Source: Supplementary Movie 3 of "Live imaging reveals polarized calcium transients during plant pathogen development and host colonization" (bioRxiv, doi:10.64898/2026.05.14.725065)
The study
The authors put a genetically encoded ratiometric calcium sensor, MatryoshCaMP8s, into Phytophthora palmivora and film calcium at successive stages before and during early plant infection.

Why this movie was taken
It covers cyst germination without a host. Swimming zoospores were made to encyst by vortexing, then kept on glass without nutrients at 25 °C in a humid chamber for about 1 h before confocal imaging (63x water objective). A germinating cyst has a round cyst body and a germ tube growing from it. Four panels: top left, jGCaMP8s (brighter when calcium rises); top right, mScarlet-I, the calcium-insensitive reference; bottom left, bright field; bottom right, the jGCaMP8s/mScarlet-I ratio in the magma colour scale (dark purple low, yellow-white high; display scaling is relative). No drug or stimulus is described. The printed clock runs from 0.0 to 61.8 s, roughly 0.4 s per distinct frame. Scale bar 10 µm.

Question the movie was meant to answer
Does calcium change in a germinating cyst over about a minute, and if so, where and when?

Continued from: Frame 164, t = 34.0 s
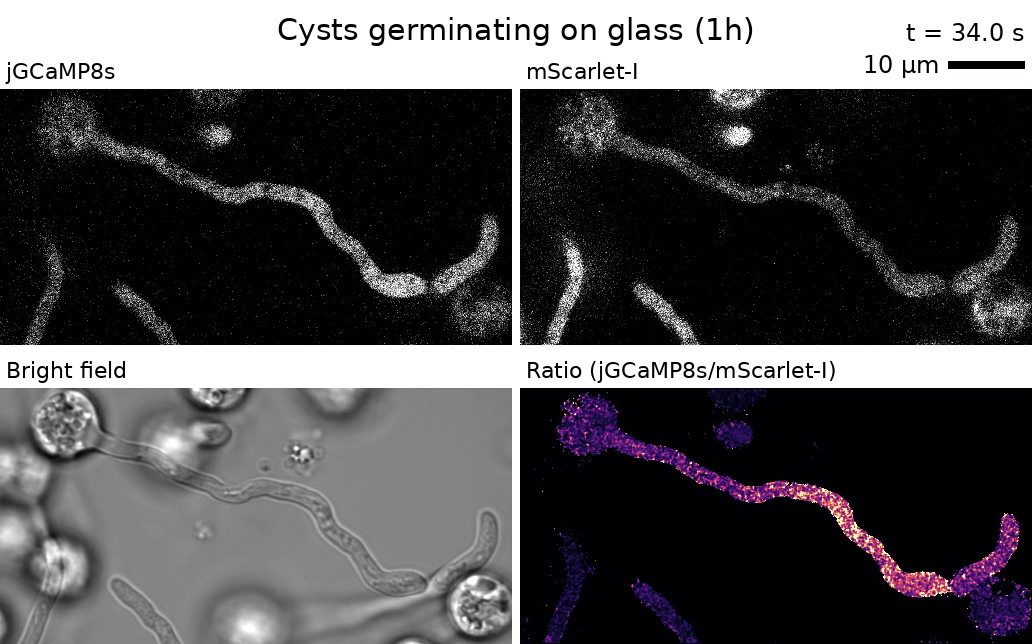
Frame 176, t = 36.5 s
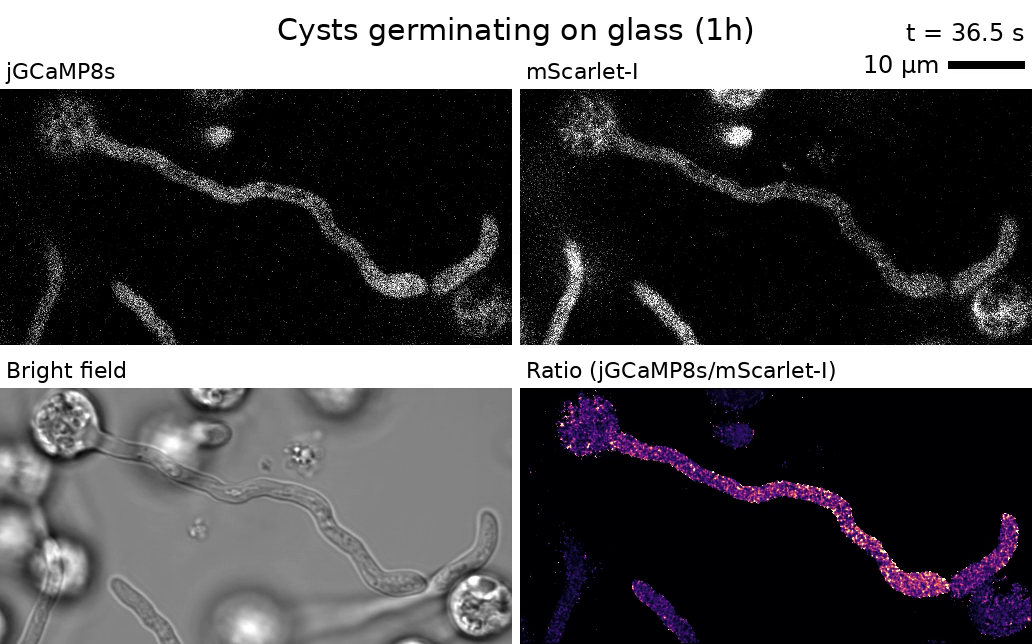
The main germling finishes clearing its tube-wide calcium rise and returns to the modest tip-high state. The cyst-facing side of the bend, where calcium crept in last, peaks only at about 34.8 s. The shaft and upper bend are still raised then, and all drop to near the level of the middle tube by about 36.1 s. The apical swelling falls less and is the highest region at 36.5 s, while mScarlet-I stays steady. A shaft that empties past a tip that does not suggests that pumps work along the whole tube while calcium probably keeps leaking in at the apex. This strengthens the idea of a raised apical baseline.

The weak rise behind the bend does not become a front toward the cyst, and the tube between bend and cyst is now nearly uniform. That fits passive spread and removal there, rather than renewed release.

The short neighbour declines gradually along its length. The right-hand lower tube brightens slightly by 36.5 s, perhaps the start of its own pulse; its tip has now advanced about 0.4 µm and the main apex and short neighbour about 0.3 µm.

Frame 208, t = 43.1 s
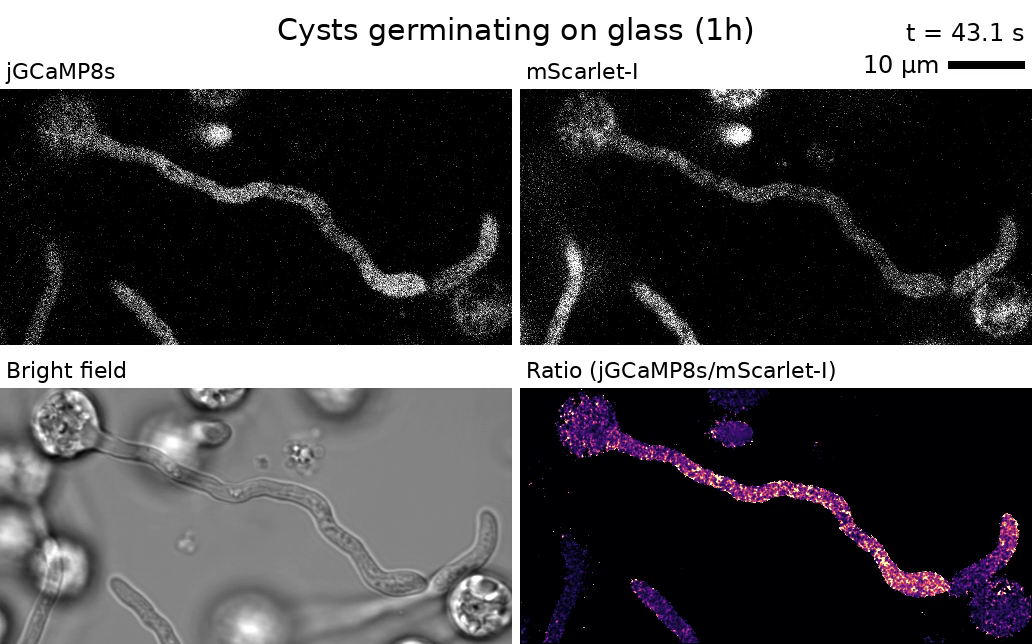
The main germling rests in its modest tip-high state for about 5 s, then shows two weak rises in different parts of its tube. At about 41.9 s the upper bend rises slightly over a few micrometres and fades within half a second, while the apex stays level. At 42.7 s a separate stretch of proximal tube, about 15 µm from the cyst, rises modestly without an mScarlet-I gain, and by 43.1 s calcium is moderate from there to the middle tube. The tube between this stretch and the bend was not raised first, so separate local release is more likely than spread from the bend. My idea that release machinery is confined to the distal tube therefore looks too strict. The apical swelling also edges up, perhaps starting a pulse. The cyst body shows at most a slight jGCaMP8s rise near 40 s, of under 10%.

The short neighbour's free end rises at 38.5 s, recovers, and rises again at 43.1 s. The right-hand lower tube's suspected pulse did develop, peaking near 37.3 s, and a second followed near 41.5 s. The small rounded profile is raised by 43.1 s. The tips keep advancing, by about 0.5 µm so far in the right-hand lower tube.

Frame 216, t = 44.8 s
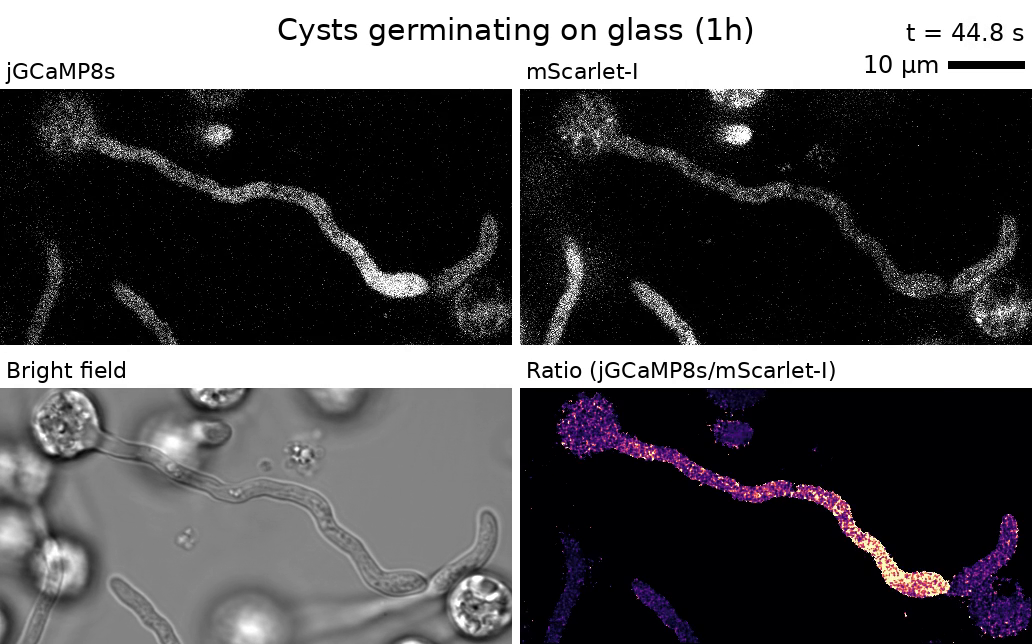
The main germling fires its apex for a third time and begins sending calcium back down the tube, so the slight rise at 43.1 s was a real onset. The apical swelling climbs steeply by 43.9 s and fills by 44.4 s. The strong rise then moves roughly 5 µm into the distal shaft by 44.8 s, about as fast as the first wave, with mScarlet-I flat. The adjoining shaft was only modest when the tip climbed, so the apex probably triggered itself. Its own rises now fall near 5, 26 and 44 s, spaced about 18–20 s.

The shaft ahead of the wave near the bend rose weakly about 3 s earlier. Whether the front crosses it will show if so small a burst leaves the release sites refractory.

Meanwhile the proximal and middle tube fade from their modest rise, and the cyst body stays low. The short neighbour's free end declines as the main tip climbs, again arguing against synchrony. Slow tip growth continues.

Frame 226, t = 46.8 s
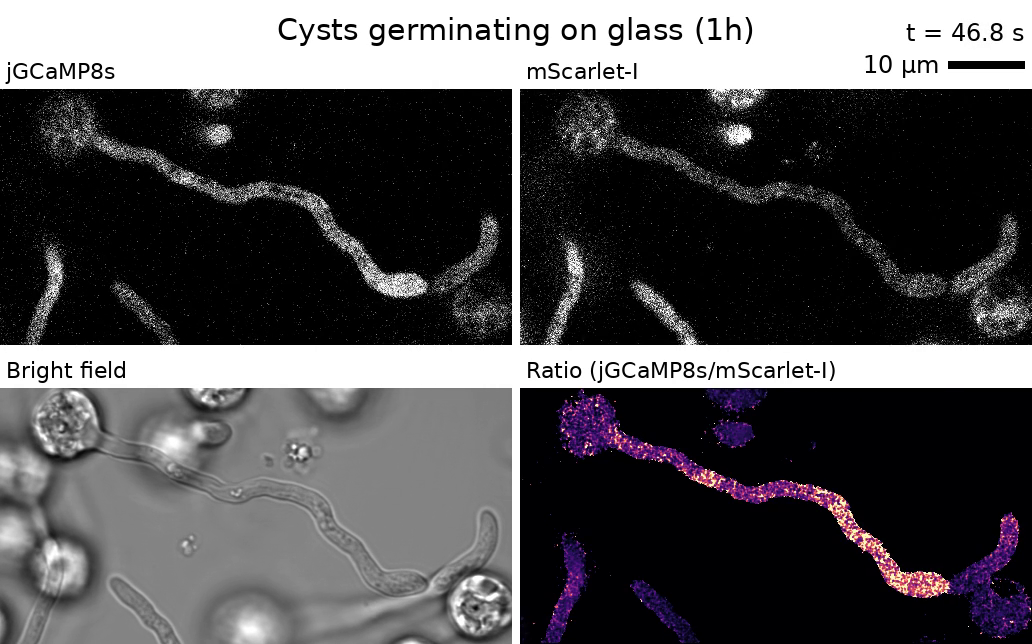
The main germling carries its third apical rise back as a full wave, then a separate site nearer the cyst fires. The strong front reaches the upper bend by about 45.6 s, at roughly 10–12 µm/s, matching the first wave's speed, and gains little ground afterwards. The bend was re-excited only 3-4 s after its weak burst, so a small burst does not leave it refractory for long. By 46.8 s the apex and shaft are easing, with mScarlet-I steady.

At 46.8 s a segment about 5 µm long, between bend and cyst, rises sharply without an mScarlet-I gain. Lower-calcium tube separates it from the stalled wave, so direct arrival of the front is unlikely and local release or channel opening is probable. It is the same stretch that rose weakly at 42.7 s, which makes it a repeated initiation site. Proximal tube can fire too, so the stall at the bend probably reflects lower excitability or spacing of sites there, not missing machinery.

The left lower tube also rises at 46.8 s, while its right-hand counterpart stays low. The main apex has advanced about 0.35 µm since the start and the right-hand lower tube about 0.55–0.6 µm.

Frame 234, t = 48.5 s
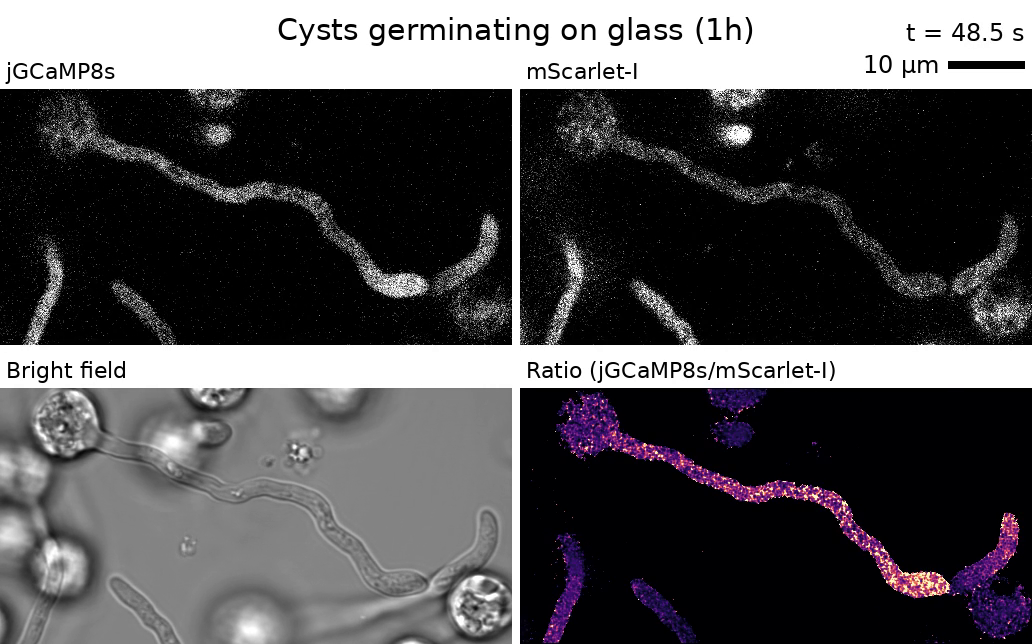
The main germling's proximal burst spreads both ways, so this part of the tube can carry a rise over a distance, not just fire locally. Between 46.8 and 47.3 s the raised segment grows from about 5 to at least 15 µm, with no matching mScarlet-I rise. All of that happens within one frame interval, so the speed is at least about 10 µm/s in each direction. The rise weakens with distance from its origin but is still too fast for diffusion alone, which suggests neighbouring release sites or channels trigger one another. It is also brief, mostly over by 48.1 s. This corrects my idea that tube nearer the cyst is simply less excitable.

Toward the tip, the rise crosses the low-calcium gap more weakly, leaving it and the bend moderately raised at 47.7–48.1 s. The bend had fired about 2 s earlier, so partial refractoriness there probably damps the wave. Toward the cyst, the rise fades near the neck, and the cyst body stays low. By 48.5 s the shaft has largely cleared and the apex is again highest.

The short neighbour's free end begins rising at 48.1 s and calcium extends down its tube by 48.5 s, while its part nearest the main apex stays lower. The left lower tube declines after 47.7 s. Slow tip growth continues.

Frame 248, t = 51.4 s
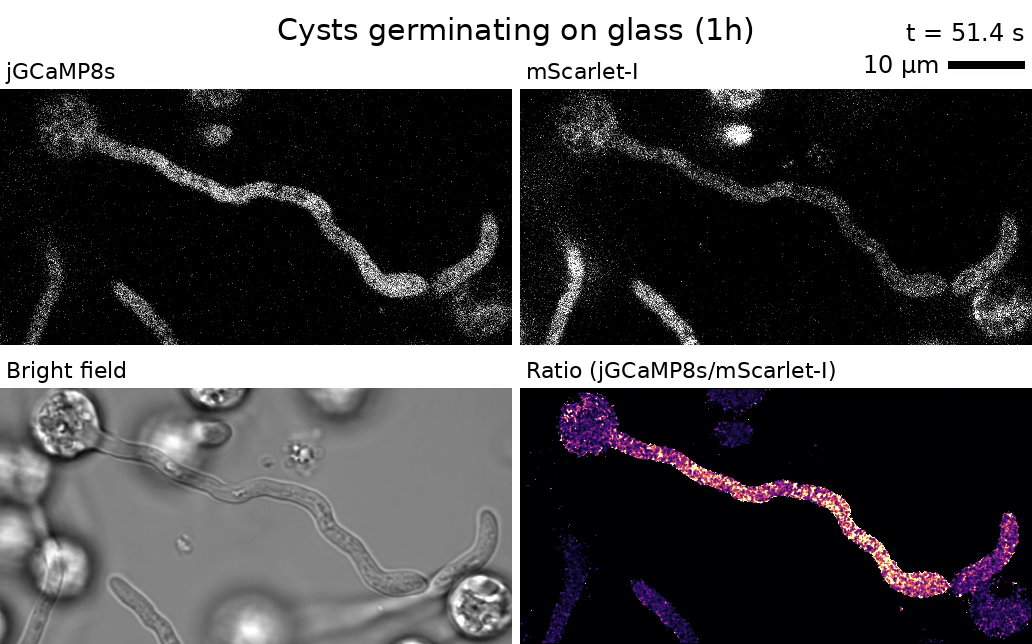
The main germling raises calcium at two sites along its tube at nearly the same time, while its apex stays out of the event so far. Until about 49.7 s the apical swelling eases from its last pulse. A short segment of proximal tube, close to where the bursts began at 42.7 and 46.8 s, then rises modestly at 50.2 s. By 51.4 s that segment is longer and higher, and the upper bend and distal shaft have climbed sharply within about 0.4 s, with mScarlet-I flat. The slightly lower stretch between them suggests two release sites rather than one travelling front, though calcium from the first may have primed the second.

The proximal site has now fired three times about 4 s apart, while the shaft fires about 6 s after the last tip wave. Recovery can therefore be short, and the distal shaft keeps no fixed interval; store refilling may set only an approximate limit.

The left lower tube falls to very low calcium, and the short neighbour stays moderately raised. The tips continue to creep forward, with the right-hand lower tube about 0.65 µm beyond its starting point.

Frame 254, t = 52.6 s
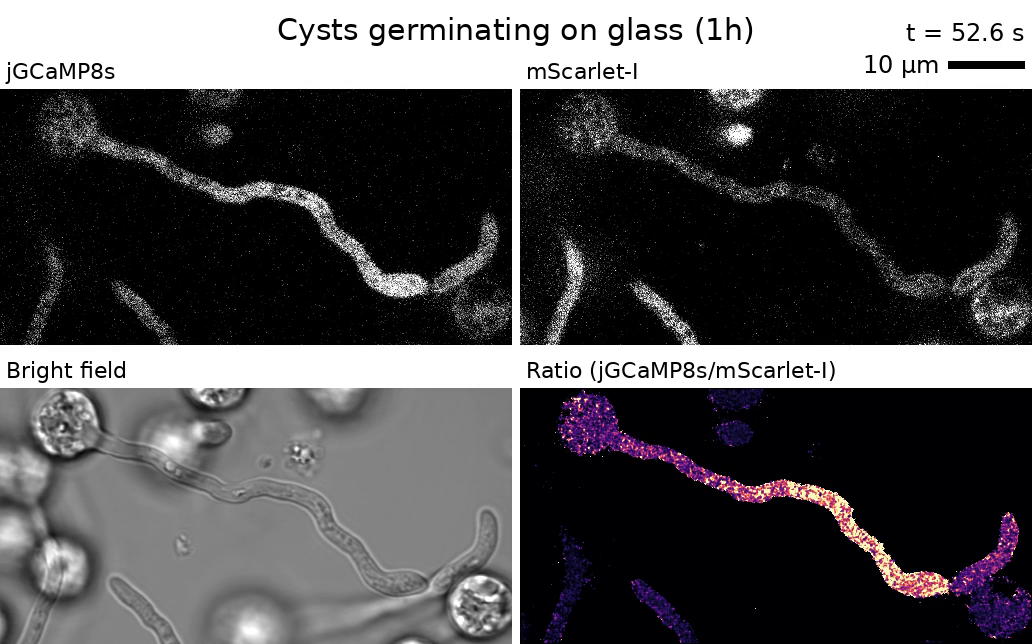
The main germling recruits its apex into the ongoing shaft event and now holds high calcium from the tip to the upper bend, so I was wrong that the apex stays out of it. By 51.8 s the shaft behind the swelling is the highest region while the bend is only moderate. The apical swelling then fills by 52.2 s, and the strong rise moves back over the bend, reaching its cyst-facing side by 52.6 s. That is roughly 10 µm in 0.8 s, close to the earlier waves, and mScarlet-I does not rise to match. The shaft probably triggered both the bend and the tip through calcium-sensitive channels or store release, as at 30–32 s, although the tip could have fired itself.

Meanwhile the proximal tube clears, while the middle tube just behind the bend begins a moderate, graded rise. The proximal tube fired just before, so local refractoriness may help stop the front near the bend.

The short neighbour stays modestly raised and the lower tubes remain low. Tip growth is too slow to see over this second.

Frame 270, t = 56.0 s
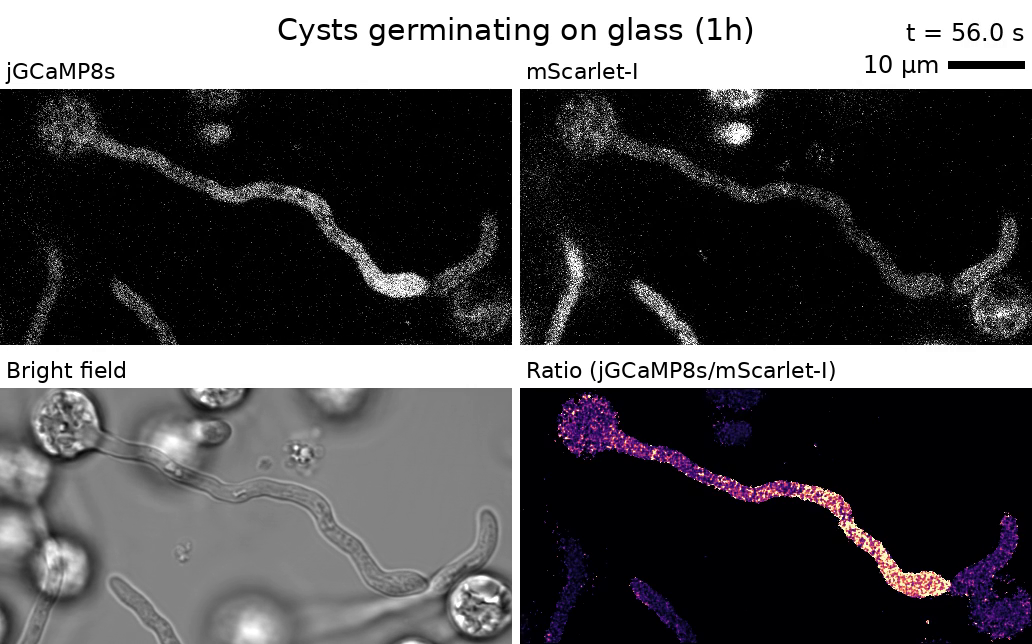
The main germling sustains its tip-to-bend calcium rise for about 4 s, its longest so far, and gives up ground only slowly from the cyst-facing end. The front edges just past the bend into the middle tube by about 53.1 s and goes no further. By 56.0 s the cyst-facing side of the bend has dropped to a modest level, while the bend and shaft are only slightly below their peak and the apical swelling remains strongly raised, with mScarlet-I steady. The bend's far side rose last yet clears first, so arrival order alone does not set clearance. A plateau this long, far outlasting the shaft burst at 18.7 s, probably means that release or entry continues in the distal tube and offsets the pumps there.

Near the cyst neck, the proximal tube rises modestly between about 54.3 and 55.6 s, then fades by 56.0 s. A lower stretch of tube separates it from the distal rise, so weak local release is more likely than arrival of the wave. The cyst body does not follow.

The short neighbour falls to low calcium while the main apex stays high, again showing independent control. The main apex has now advanced about 0.4 µm and the short neighbour about 0.5 µm since the start.

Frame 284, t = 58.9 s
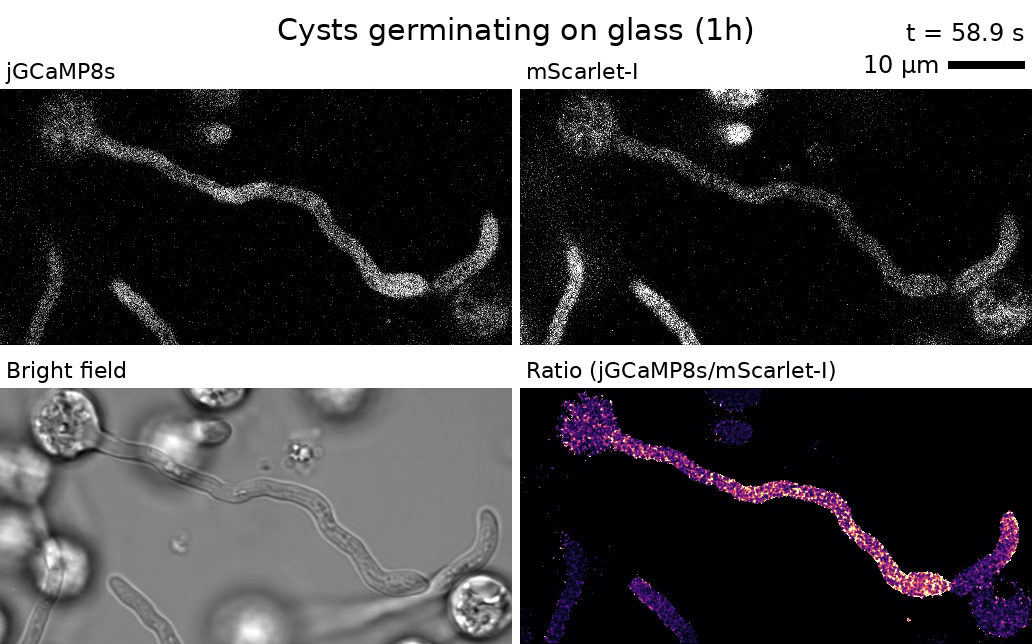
The main germling is clearing its tip-to-shaft calcium rise, again emptying the shaft faster than the apex. Both stay strongly raised until about 57.2 s, nearly 6 s after the event began. The shaft then falls more or less evenly, and by 58.9 s it is only moderate, while the apical swelling remains the highest region with mScarlet-I steady. This repeat of the earlier pattern fits pumping along the whole tube against continuing entry at the tip.

On the cyst-facing side of the bend, the middle tube rises modestly from about 57.2 s and holds as the bend falls. Calcium diffusing from the bend could contribute, but the timing also fits weak local release, about 4 s after this region was last raised. No strong front forms, and the cyst body stays low.

The short neighbour's free end begins another rise by 58.9 s as the main apex declines, while its part nearest that apex stays low, so the tips still act independently. Slow tip growth continues.

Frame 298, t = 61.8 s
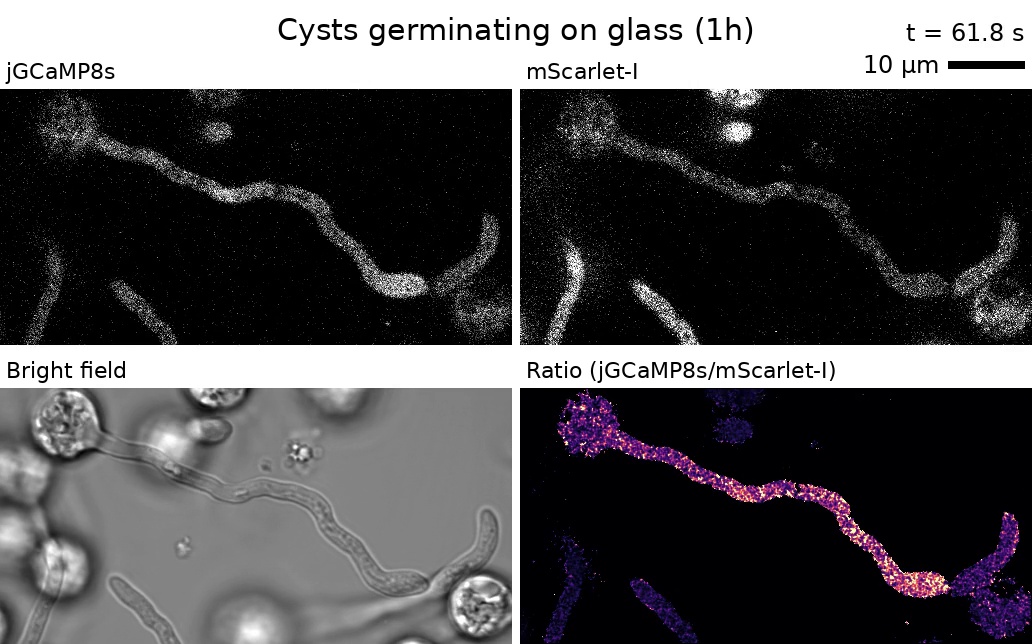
The main germling fires a last, brief calcium pulse at its apex before its previous rise has fully cleared. The apical swelling climbs from about 59.7 s, peaks near 60.1-60.5 s, then eases by 61.8 s, while mScarlet-I stays flat. The pulse reaches only the adjoining few micrometres of tube, and the shaft beyond stays modest. The shaft cleared only about 2 s earlier after a long event, so partly refilled stores may have limited the spread, or the tip input was simply small. The middle tube's modest rise persists near the bend without becoming a front. This pulse also loosens the 18–20 s tip spacing I proposed.

The short neighbour's free end falls to low calcium as the main apex climbs, again out of step.

Over the minute, a germling without a host or added stimulus keeps a modest tip-high level and adds irregular bursts and waves from tip and tube, while its cyst body stays low. The tubes grow throughout: the right-hand lower tip gains about 0.7 µm and the main apex and short neighbour about 0.5 µm each, while tube walls stay put. This advance is slow and looks steady, so the movie cannot show whether single pulses drive extension.

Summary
The *P. palmivora* germling keeps calcium modestly higher in its distal tube and swollen apex than near the cyst, and adds repeated transients. The apex fired at about 5, 26, 44 and 60 s. The first and third rises travelled back to the upper bend at roughly 10–12 µm/s, the second stopped short of it and the fourth stayed near the tip. The tube shaft fired separately near 2, 18.2, 30, 41.9 (weakly) and 51.4 s; the 30 s and 51 s events came to include the apex, and the last held the distal tube high for almost 6 s. A site about 15 µm from the cyst fired near 42.7, 46.8 and 50.2 s, and at 46.8 s spread both ways. The cyst body showed no comparable transient. The fast spread probably reflects channels or stores triggering one another, and the recovery pumping, with continued entry at the tip; neither was tested. Neighbouring germlings pulsed repeatedly on their own schedules. All three measurable tips grew, by about 0.5–0.7 µm over the minute. The main germling's mScarlet-I holds over seconds but falls by about 45% across the minute. Neighbours in the same field lose at most about 20%, so uniform bleaching does not easily explain it and the cause is unknown. Because jGCaMP8s does not climb in parallel, slow upward drift in the ratio, including the cyst's, should not be read as rising calcium.

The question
Yes, calcium changes within the minute, and the movie shows this clearly for the main germling. jGCaMP8s brightens locally without a matching mScarlet-I gain, so changes in thickness or sensor amount cannot explain the transients. They arise at the apex (about 5, 26, 44 and 60 s), in the shaft (2, 18.2, 30 and 51.4 s) and in the proximal tube (42.7, 46.8 and 50.2 s), and spread most visibly at 5.4–7.0, 30.3–31.1 and 44.4–45.6 s. Timing is answered only partly: spacing is irregular, stretches can fire again within 2–4 s, and a minute is too short to establish a rhythm. How typical this is remains open, since one germling is seen whole. Source, trigger and function are not addressed.

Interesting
1. The tube has several initiation sites, and waves often stall near the upper bend. Excitability may vary along the tube, or recent firing may leave some stretches refractory. I am confident about the sites, unsure about the cause. In *Aspergillus fumigatus* germlings stressed with high external calcium, waves also start at tips and at subapical foci, without a repeating pattern (PMC7617832). Local calcium uncaging at set intervals, with an ER marker, would test this.

2. Tips grow while calcium pulses, but slowly and, as far as can be resolved, steadily. The main apex, which lies against a neighbour, gained about 0.5 µm and the free right-hand lower tip about 0.7 µm. I am confident that they grow, but not that contact slows the main tip, or that pulses drive extension: each pulse would account for about 0.1 µm, near the limit of detection. Longer, sharper imaging of free and obstructed tips, with a vesicle marker, would test whether pulses precede extension.

3. Closely placed tubes show no consistent timing relation. The short neighbour usually fires from its free end, away from the main apex, but near 32.7 s its part beside that apex rose first, while the main apex was high; the main apex's rises at 26 and 44 s had no such follower. This suggests each germling generates its own signals. I am moderately sure; occasional overlap, as at 5–6 s, leaves weak coupling possible. Cross-correlating many pairs at different distances, and laser-stimulating one, would test it.

